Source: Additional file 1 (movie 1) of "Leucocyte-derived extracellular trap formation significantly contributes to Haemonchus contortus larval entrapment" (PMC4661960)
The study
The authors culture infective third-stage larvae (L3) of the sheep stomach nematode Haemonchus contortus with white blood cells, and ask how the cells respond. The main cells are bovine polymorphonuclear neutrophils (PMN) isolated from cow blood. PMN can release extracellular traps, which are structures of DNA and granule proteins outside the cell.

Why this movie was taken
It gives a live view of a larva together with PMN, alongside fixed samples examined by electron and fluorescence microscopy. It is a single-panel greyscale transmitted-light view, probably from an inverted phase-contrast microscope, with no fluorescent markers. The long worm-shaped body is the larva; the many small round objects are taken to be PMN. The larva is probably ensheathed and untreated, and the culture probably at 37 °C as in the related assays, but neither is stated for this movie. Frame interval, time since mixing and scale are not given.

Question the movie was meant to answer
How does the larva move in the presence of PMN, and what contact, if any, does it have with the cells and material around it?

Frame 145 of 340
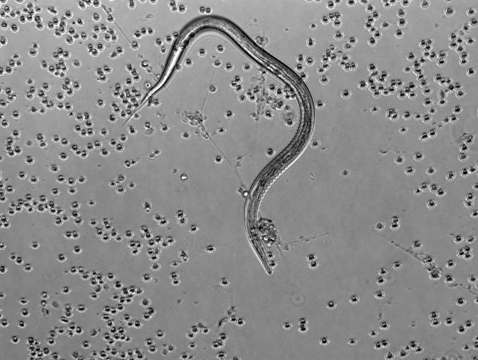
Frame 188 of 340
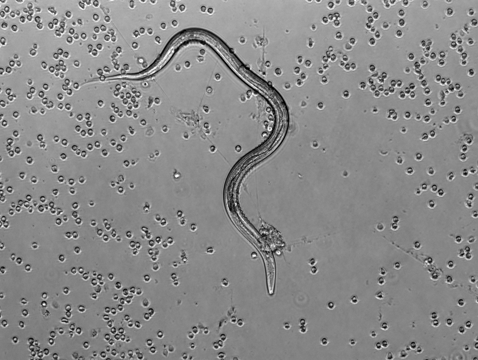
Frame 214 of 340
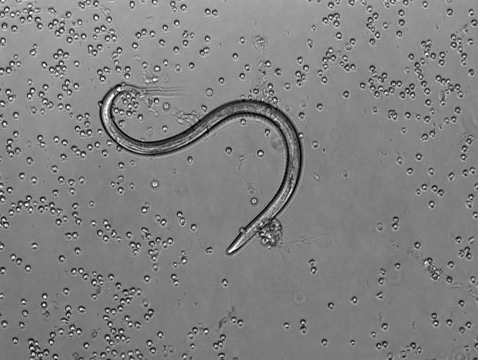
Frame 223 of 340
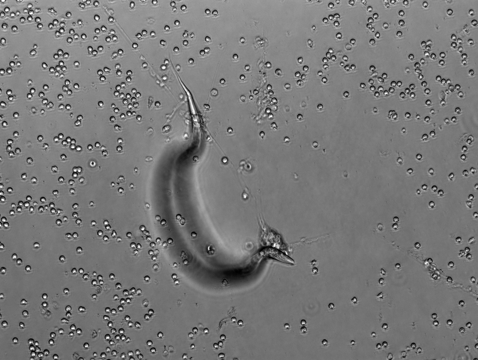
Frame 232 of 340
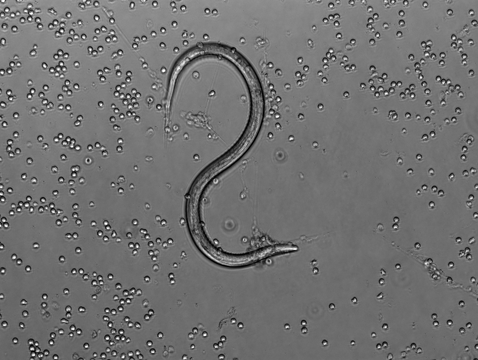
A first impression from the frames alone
The thrashing larva may be feeding loose PMN into its own tether. Seen: at 107-126 the clump looks compact and mainly granular. From about 155-188 bright round cells appear on its edge, and at 281-330 several outline it. The body also pushes cells into rows and groups nearby, for example around 281-303. Inference: stirring and sweeping could deliver PMN to sticky material, so a struggling larva would enlarge the aggregate that holds it. Changing focus also changes how visible edge cells are, so growth is not established.

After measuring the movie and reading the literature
Thrashing larva hands one cell to its tether
Of seven loose cells followed near a snared worm larva, one appears to pass from the moving body to the sticky strand holding the worm, but the clump itself is not shown to grow.

The tests that the claim most needs cannot be run: no movie has a paralysed or killed larva, fixed focus or labelled cells. The tests that could be run do not support a larva building up its own tether.

The larva is held near its neck by a granular clump that the paper calls an aggregated extracellular trap, with fine strands as anchors. The 'compact' clump of frames 107-126 coincides with a change of focus. A bright round cell is on its edge already at frames 2-20 and two at 90. By hand count, edge cells go from one or two to two or three, a change of none to one while the clump rotates and cells pass in and out of view. Area does not settle it, because the value follows the window I drew.

I could follow seven loose cells near the clump; one was captured. Two rode on the body at 239-250. When the body moved away at 251-253, one stayed at the strand end of the clump, and it stood clear of the worm by 262. A cell in that position is still there at 335-336. The other rider was dropped on the floor. A third cell kept beside the neck at 172-221 without joining, and four swept into a row at 276-284 were left there.

Even the one capture has a weak link. The body covers the cell at 273-275, and the automatic tracker lost it between 262 and 276 in both directions, so I joined the two parts by eye. The attached cell moves with the clump at 321-336 (r=0.98 and 0.90 while a floor cell moved 1 pixel), but at 284-311 the match is weak (0.83 and 0.07), with poor clump tracking. Movie 2, with another thrashing larva, shows no evident gain (0 of 1).

What is seen is one cell passing from body to tether. That the cells are neutrophils, the tether is DNA, and the sticking is by trap material are all untested here. Passive carriage with occasional sticking is my best reading, at about 60%.

All seven figures and both movies of the source were examined; none reports such a transfer, though more traps and more entrapment with time are reported. The nearest opened paper, on Dirofilaria, finds that dead larvae induce traps equally but are entrapped less, 38 against 52%. What is left as new is a live view of one cell, in one movie.

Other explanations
1. Refocusing and rotation of cells already in or on the clump explain the whole impression, about 32%. For: altered focus at 107-126, edge cells at 2-20 and 90-98, the neck turning the clump, a second edge cell emerging from under the body at 285-286. Against: the body-riding cell left behind at 251-264.
2. Thrashing enlarges the tether, about 5%. For: one capture; larger late area values. Against: net edge count 0 to +1, area set by the window, 6 of 7 followed cells not captured, 0 of 1 other movies.
3. Active crawling of PMN to the clump, about 3%. Cannot be tested without a frame interval; the one captured cell came on the body.
Movement increasing NET release is untestable here; viable and heat-inactivated larvae induced NETs equally.

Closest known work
PMC5951940 (Dirofilaria immitis; passages opened) is nearest. Same: larvae held by NETs, and entrapment depends on motility (52% vital, 38% heat-treated microfilariae) although NET induction does not. Differs: canine cells and endpoint counts. Left as new: only a live view of one cell passing from the larva to its tether.
PMC4661960 (source; opened): same clump and anchors, no delivery reported.
PMC6279769 (bovine neutrophils, Ostertagia and C. elegans; passages opened): heat-killed C. elegans induced similar NETs; no cell carriage in the passages read.
PMC5113990 (Pseudomonas; passages opened): swimming triggers NETs by making contact, and forced contact replaces it; a bacterium, and NET release rather than carriage.
PMC8406770 (Strongyloides ratti) and PMC8298094 (neutrophil swarms): search entries only, not opened.

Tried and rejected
Edge cells first appearing at 155: rejected. Growth by texture area: inconclusive, set by hand-drawn windows. Automatic tracking through 262-276: failed in both directions, with and without a smaller search. Co-movement with the clump: clear at 321-336, weak at 284-311. Same field in both movies: static-pattern correlation 0.04, against 0.76 for two halves of movie 1. Repeated frames: no neighbouring pair differed by under 0.05. Not possible with this material: fixed-focus counts, blind counts by a second reader, labelled cells, paralysed or killed larvae.

